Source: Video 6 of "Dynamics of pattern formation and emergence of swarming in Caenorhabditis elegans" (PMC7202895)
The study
The authors place many worms on bacterial food, control the ambient oxygen in a gas-flow chamber, and ask how oxygen sensing, worm density and bacteria affect how the animals move and distribute themselves. They also build a mathematical model.

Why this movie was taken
It is the low-density counterpart of a similar high-density movie, comparing two strains. Six panels: the top row is the laboratory strain N2, the bottom row is the npr-1 mutant, which differs from N2 in oxygen preference. The large circular region in each panel is the bacterial lawn (probably E. coli OP50, the standard food here); the small dark lines are worms. Greyscale camera images, no fluorescent marker. The green box in each panel prints the ambient oxygen set in the chamber: 1% in all panels at the start; at the end 7% (left), 16% (middle) and 21% (right). The columns appear to be separate runs on the same plates. No clock or scale bar is printed; the frame interval is not stated.

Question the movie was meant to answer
At low worm density, how are animals of each strain distributed on and around the lawn at different ambient oxygen levels, and do the strains differ?

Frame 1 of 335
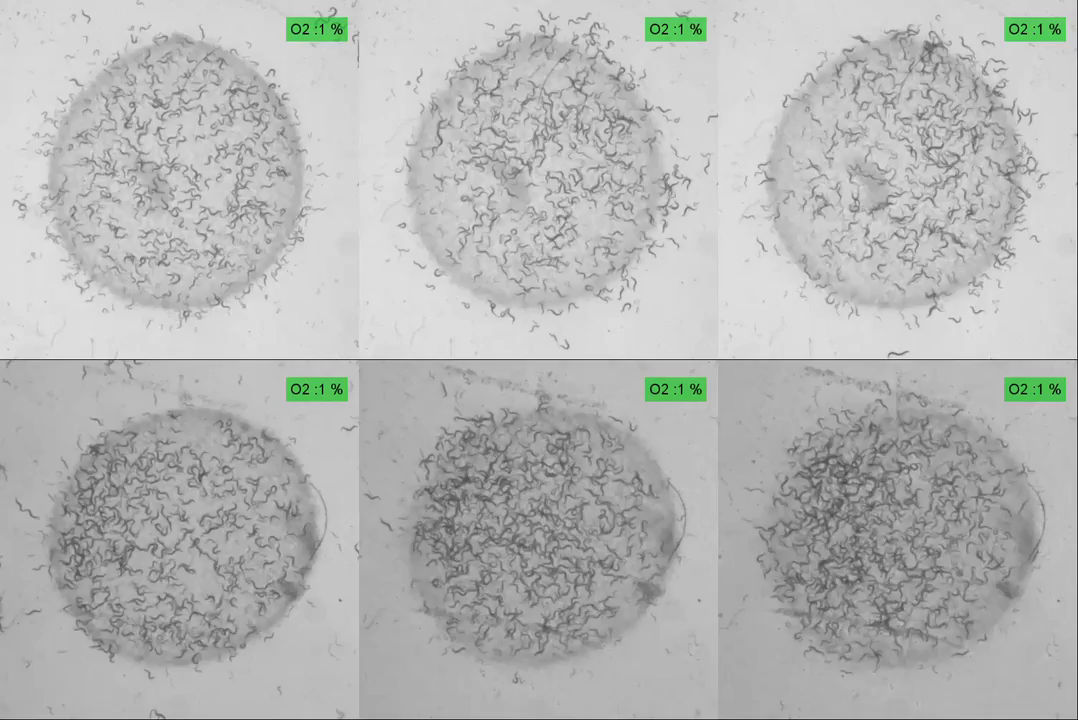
Each panel is a small feeding ecosystem: worms graze a bacterial lawn while both animals and bacteria consume oxygen that diffuses in from the chamber gas. Oxygen at a worm's body can therefore fall below the printed value, most where bacteria are thick, as they usually are at a lawn's rim, or where animals crowd. In other work, the URX, AQR and PQR neurons signal high oxygen through soluble guanylate cyclases, while BAG neurons respond when it falls. N2's highly active neuropeptide receptor NPR-1 damps the RMG hub circuit linked to URX; without it, npr-1 animals strongly avoid 21% oxygen, and typically gather at the border and clump. The experiment asks whether raising oxygen from 1% to 7, 16 or 21% separates the strains when worms are sparse.

At 1%, respiration is probably limited and there is no high oxygen to escape. Both strains are dispersed across the lawn, mostly as individually resolvable, curved bodies, with no compact clumps or continuous border ring. Many N2 worms straddle or lie just beyond the edge, whereas npr-1 worms mostly remain inside, denser on one side, especially in the middle and right runs. That unevenness may be residual from earlier conditions; a single frame cannot show speed.

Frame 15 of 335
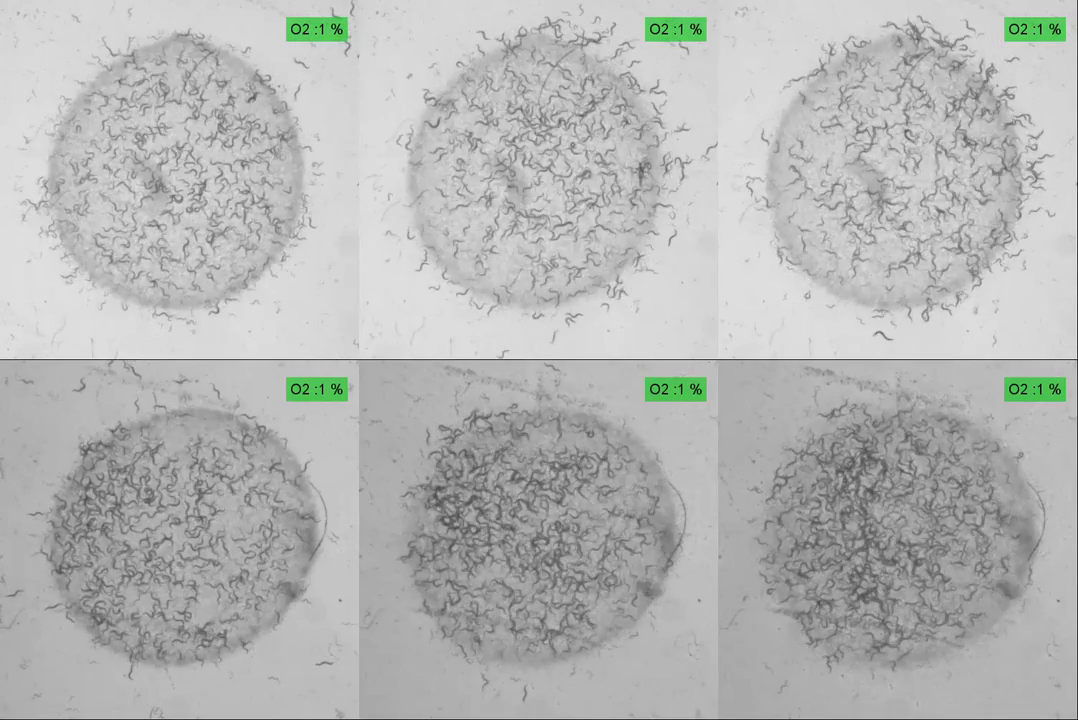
Worms of both strains crawl vigorously at 1% oxygen: individuals change position and posture between successive views, and within five frames the worm pattern is almost wholly renewed, while each population stays spread over its lawn. In other work, feeding worms shifted to about 1% oxygen turn, then switch to persistent fast forward movement as if escaping hypoxia, and npr-1 mutants do this normally (PMC9249223). The roaming here is therefore probably a hypoxia response shared by both strains, with no well-oxygenated place nearby to stop it.

N2 animals still straddle the rim and occupy nearby bare agar, with individuals there coming and going. Bacterial respiration may make the rim locally worse, but the frames do not measure that. The npr-1 worms remain mostly inside. Their one-sided crowd holds in the left run, while in the right run it shifts inward into a loose, dense band. Brief contacts or chance encounters could produce that band. Neither strain forms a stable border ring, so this remains the low-oxygen baseline.

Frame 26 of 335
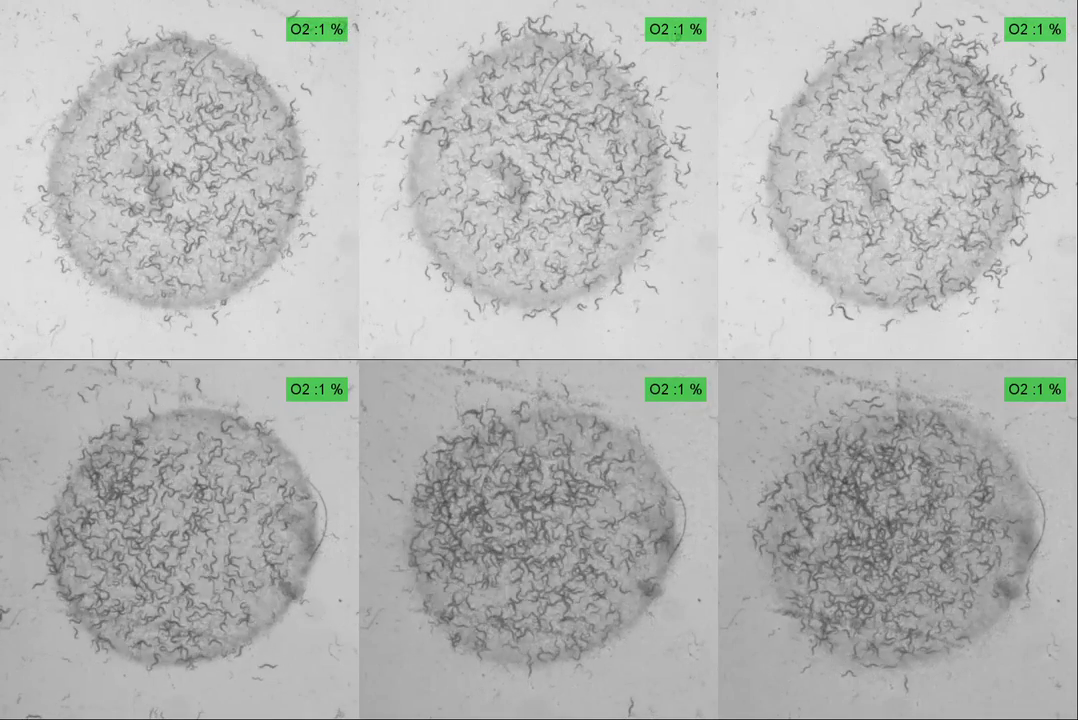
Both populations remain in the low-oxygen baseline, with worms still crawling and no lasting aggregate forming. The clearest change is among the npr-1 animals of the right run: their dense band loosens and spreads into a broader crowd, where bodies cross and separate rather than packing into a clump. That weakens the idea of stable mutual attraction and suggests the band was a transient product of movement and encounters. At 1% there is probably little high-oxygen drive from URX to make staying in a group worthwhile.

The npr-1 bias is not erased, however. Worms in the middle run stay denser on one half, leaving the opposite flank sparse, and a loose patch persists near one edge in the left run. Slow mixing of an earlier distribution could explain this, as could uneven bacteria, which these images cannot measure. N2 worms still occupy the lawn and straddle its rim, without accumulating into a border ring.

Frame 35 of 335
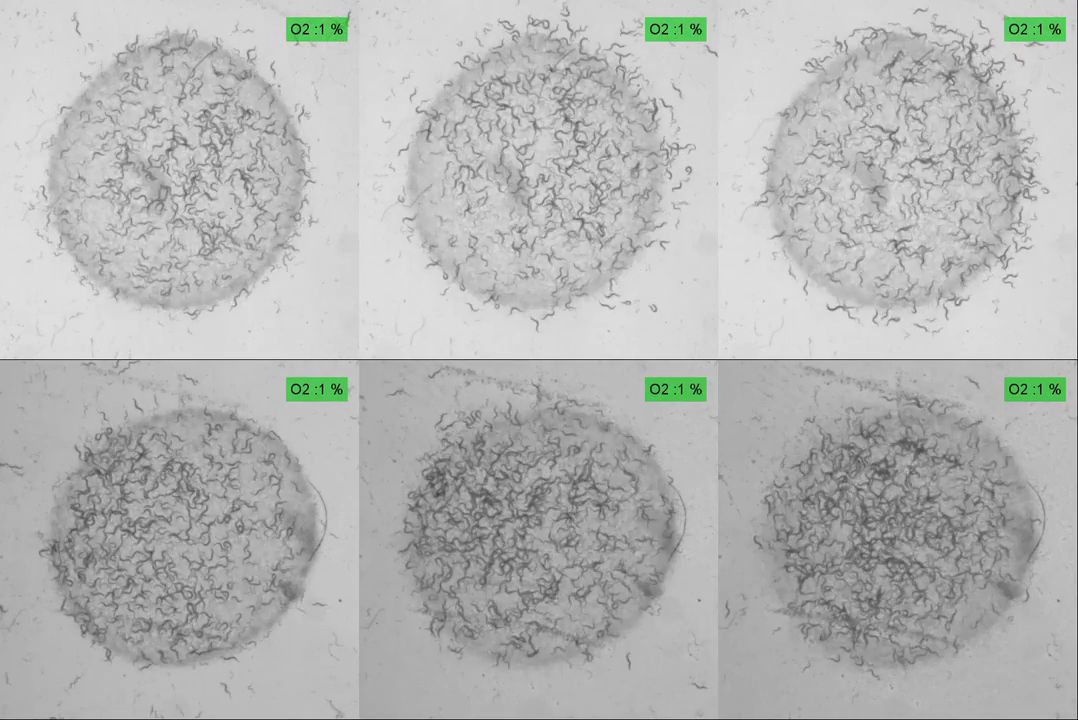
Both strains are still roaming under 1% oxygen, and their crawling continues to rearrange the crowd without producing lasting clumps. Among the npr-1 animals, the loose patch near the edge in the left run thins as worms spread along that flank. In the right run, small knots of crossing bodies dissolve and re-form elsewhere. This turnover fits chance encounters better than worms slowing down and staying with neighbours, as npr-1 animals typically do in high oxygen.

The uneven distribution is not unique to npr-1, as earlier notes implied: N2 worms in the middle and right runs also leave one flank sparse, and in the right run many gather loosely along the opposite rim. A strain-specific social drive is therefore unlikely to be the whole explanation; starting position, uneven food or slow mixing could contribute. The steadier difference is that N2 still straddles the edge more, while npr-1 remains mostly inside.

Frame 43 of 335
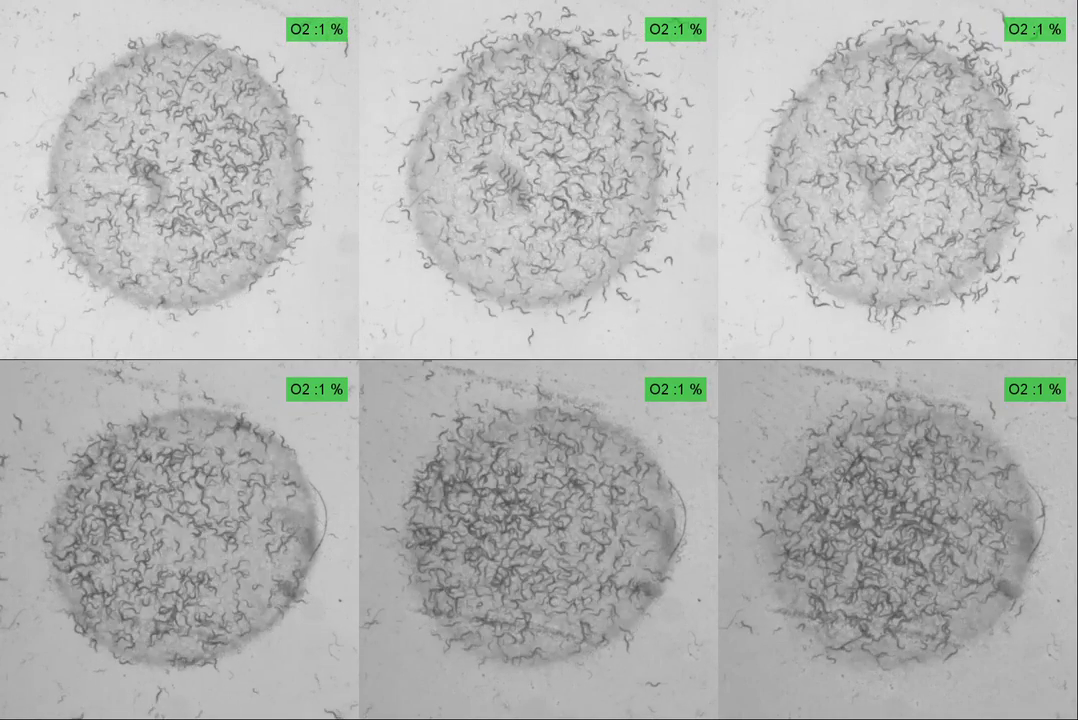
Both strains are still at the 1% oxygen baseline, and their crawling redistributes worms locally without building a lasting aggregate. The N2 crowd along one rim in the right run loosens, leaving mostly separate animals and a small knot at the edge, so that gathering looks more like temporary traffic than a settled border preference. N2 worms still extend onto bare agar in all three runs.

The npr-1 animals remain mostly on food. In the right run, the knots near one edge break up while bodies continue to cross in the lawn's interior, and the flank opposite the crowd stays sparse. Worms in the left run thin out near the centre but remain common along one side. Contacts therefore turn over faster than the broad density bias, which fits slow mixing of individually roaming animals. A local difference in food or oxygen could also maintain that bias; neither is measured here.

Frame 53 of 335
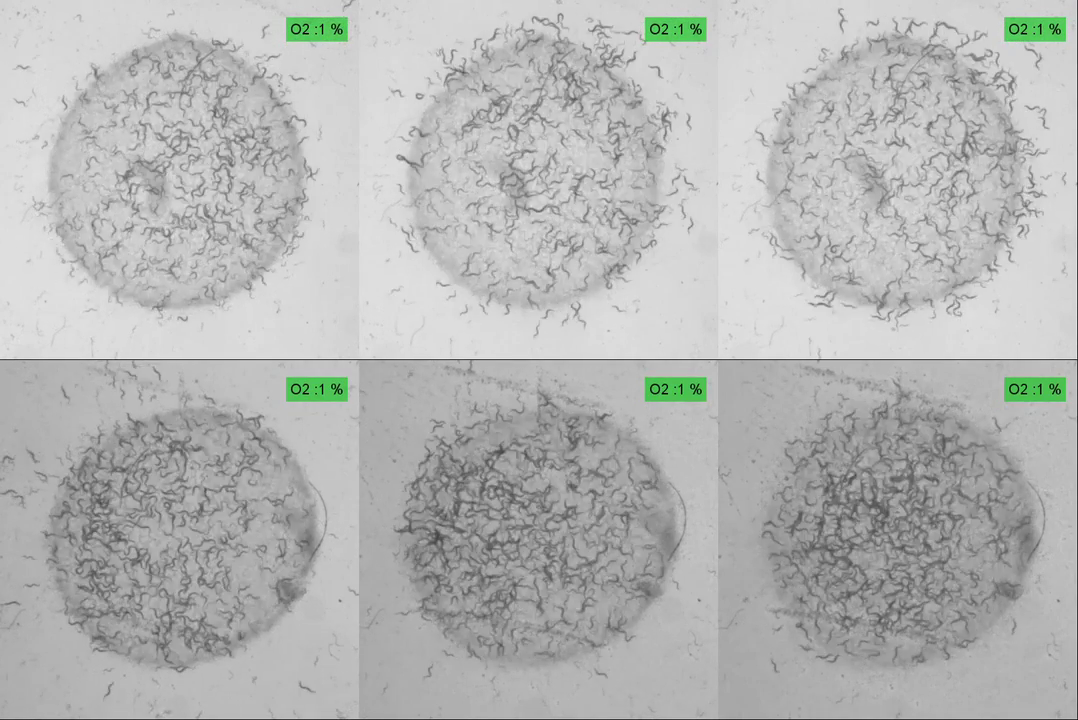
Both strains are still roaming at 1% oxygen, and the npr-1 bias is now wearing down in one of the three runs. In the right run, npr-1 animals spread from their dense side into the previously thin flank, although the original side remains fuller; in the left and middle runs the fuller flank holds. Because the gas has not changed, the right run supports slow mixing of an earlier distribution there, but the other two leave room for a fixed difference in food or for slower mixing.

A few npr-1 worms in the middle run also reach one stretch of rim and extend past it as a loose group that lasts through this interval. Low oxygen on thick bacteria could be pushing them outward, but ordinary wandering would look the same, so the strain difference in edge crossing is one of degree. N2 worms still straddle the rim in the middle and right runs, but fewer do so in the left run, so that tendency also varies between runs. Neither strain has formed a compact clump or border ring.

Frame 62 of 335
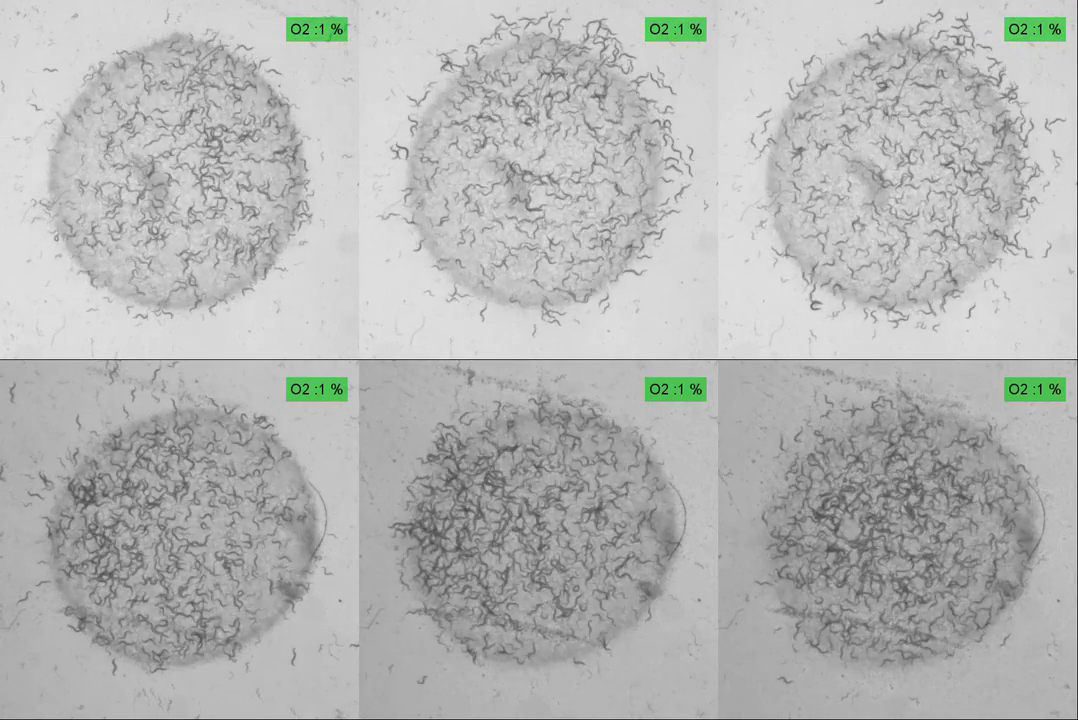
Both strains remain in the roaming state at 1% oxygen, and encounters keep making and undoing small contacts. In the left run, N2 worms gather into a small knot inside the lawn, while npr-1 worms form a similar one near their crowded flank late in the interval. In the N2 middle run, the worms gathered near the lawn's centre spread out. Because N2 also forms such knots, brief contact at this oxygen level does not by itself indicate the npr-1 social response.

The npr-1 runs now differ in how even they are: in the left and middle runs the fuller flank stays crowded, although worms still occupy the rest of the lawn, while the right run keeps the more even spread it has just reached. Slow mixing alone may therefore be too simple; uneven food or a local oxygen difference could help hold animals where the bias persists. N2 worms in the middle and right runs continue to spill past the rim, especially along one stretch. Wandering or outward escape from oxygen-poor bacteria could explain this, and neither strain builds a border ring.

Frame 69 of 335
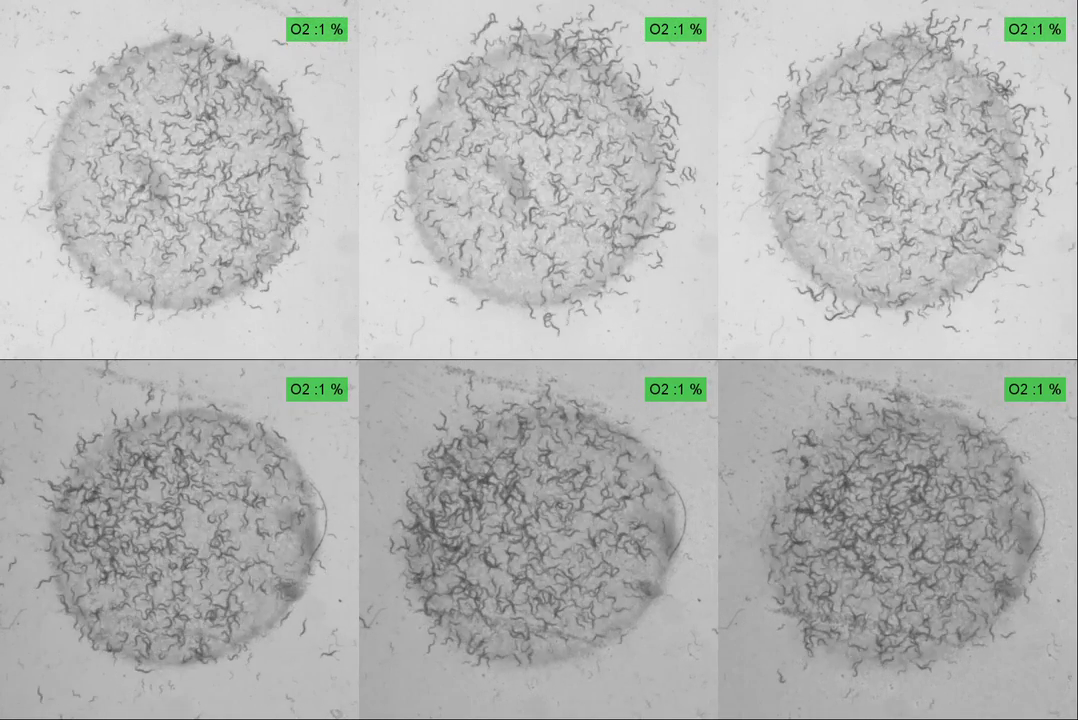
Both strains are still roaming at 1% oxygen, and their small gatherings prove short-lived. The N2 knot inside the left lawn comes apart and its worms spread out. In the middle run, N2 worms bunch briefly on a darker patch near the lawn's centre, then mostly leave it. The npr-1 knot at the crowded flank of the left run also loosens. Worms of both genotypes therefore separate readily after contact, as expected if little high-oxygen drive from URX is holding them together.

The broad npr-1 bias outlasts these contacts: the same side of the lawn is fuller in the left and middle runs, and less clearly so in the right. If these are repeat runs on one plate, that recurrence favours a persistent feature, such as uneven food or a local gas gradient, over chance, although carry-over between runs could do the same. N2 still spills over one stretch of rim in the middle and right runs, without forming a ring.

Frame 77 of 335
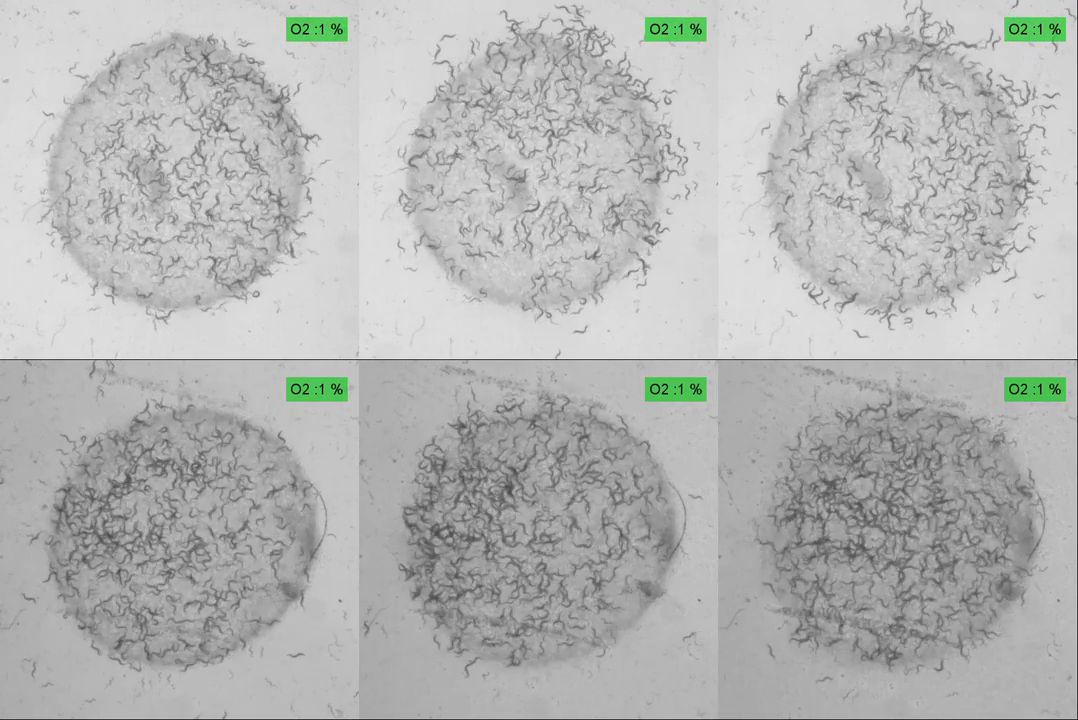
Both strains are still roaming at 1% oxygen, and their contacts keep turning over. In the N2 right run, a small knot forms near the lawn's interior and disperses within this interval, while the flank beside it stays nearly empty even though worms line the rim just outside. N2 animals also keep spilling over the same stretch of edge in the middle and right runs. Oxygen-poor bacteria could be pushing them out, but nothing here shows that they are fleeing rather than wandering.

The npr-1 worms remain mostly on food. Their fuller flank persists in the left and middle runs, whereas worms in the right run form a looser mesh of crossing bodies around small gaps that open and shift. This differs from the compact, lasting clumps typical of npr-1 at high oxygen in other work, and fits a low URX drive. The persistent bias still favours a local feature or carry-over between runs over social attraction.

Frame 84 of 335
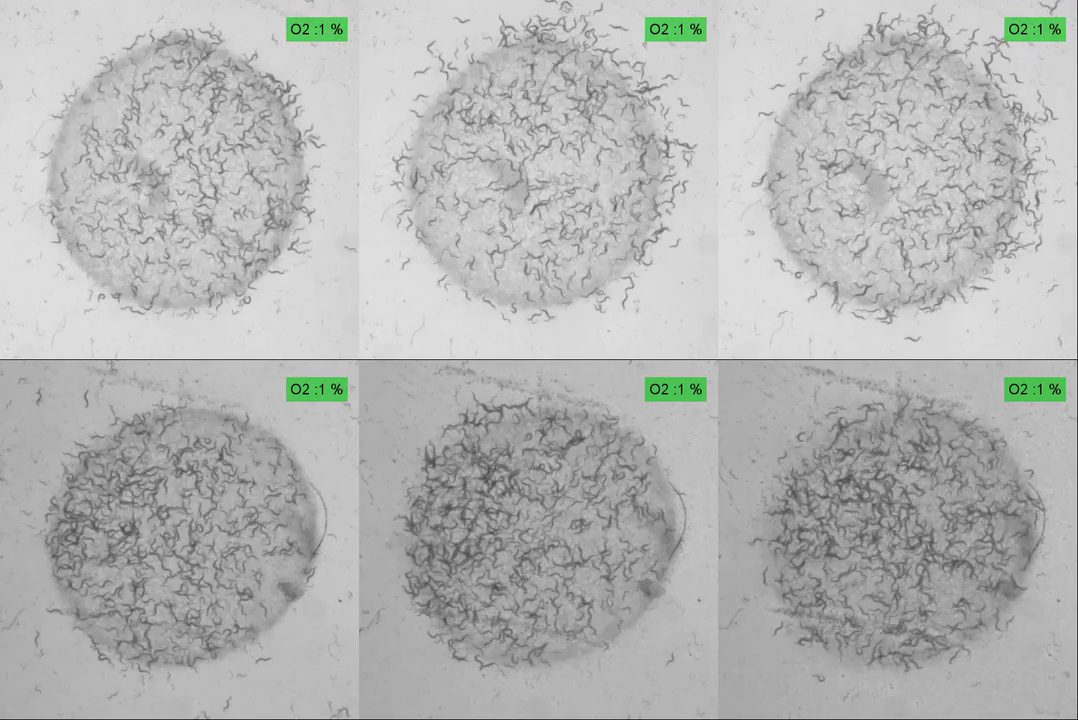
Both strains are still roaming at 1% oxygen, and N2 has now evened out more than npr-1. In the N2 right run, worms spread thinly into the flank that was nearly empty, so it was not a place they consistently avoid; chance or slow mixing explains that gap better than poor food or gas there. N2 animals in the middle and right runs still spill over the same stretch of rim, remaining mostly separate on the bare agar.

The npr-1 bias instead holds: worms stay densest on the same flank in the left and middle runs, and in the right run they thicken toward that side again. In the middle run, some also collect in a short, loose row along the nearby edge that lasts for several frames. Most crowded bodies keep changing position, so slowing on a favourable patch is possible but lasting clumping is not evident. Telling these apart would require tracking speed and turning.

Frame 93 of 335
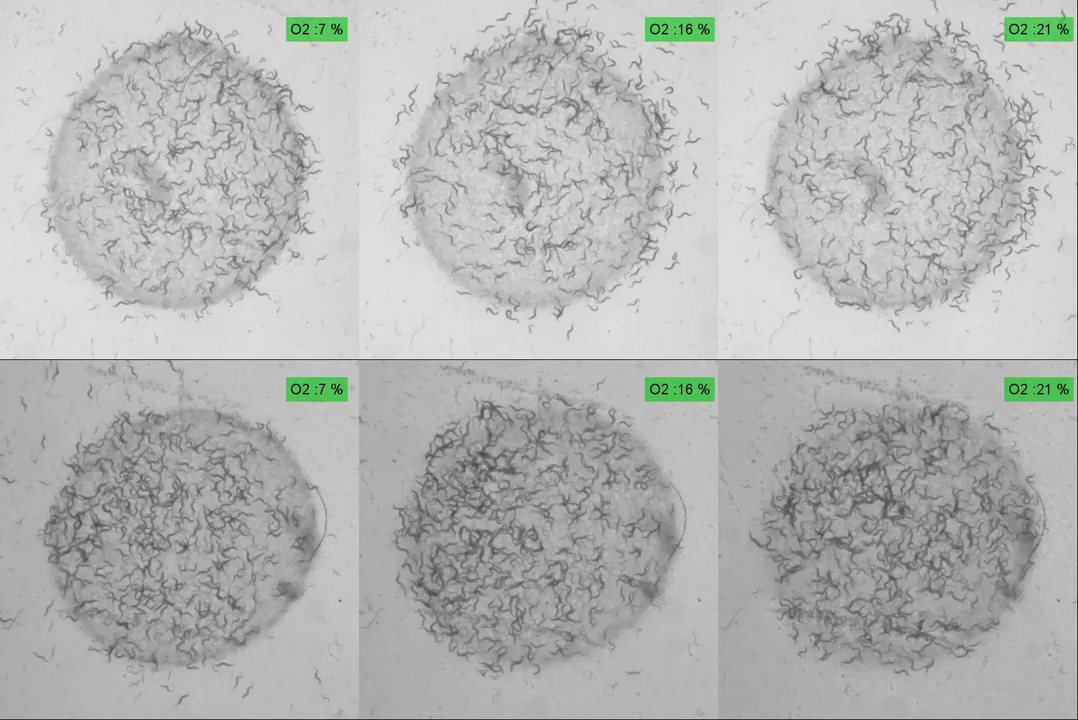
The chamber setting now steps from 1% to 7, 16 or 21% (the printed value changes at frame 86), and neither strain reorganises or slows at once. Over five frames the worm pattern is still almost wholly renewed in every panel, so the animals behave as if still hypoxic. The new gas must fill the chamber, while bacteria and worms resume faster respiration and draw oxygen down on the lawn, so the dose at each body probably rises less, and later, than the printed value.

A first hint of a strain difference comes at the end. In 21%, npr-1 worms in the crowded interior draw into thicker strands and one dark knot, with clearer gaps beside them. At 16%, bundles thicken on the already full flank, whereas at 7% the densest patch loosens, although that flank stays fuller. This ordering could reflect URX-RMG drive growing with oxygen, but similar knots formed and dissolved at 1%, so persistence must decide. N2 worms stay mostly separate and still straddle the rim in all three gases.

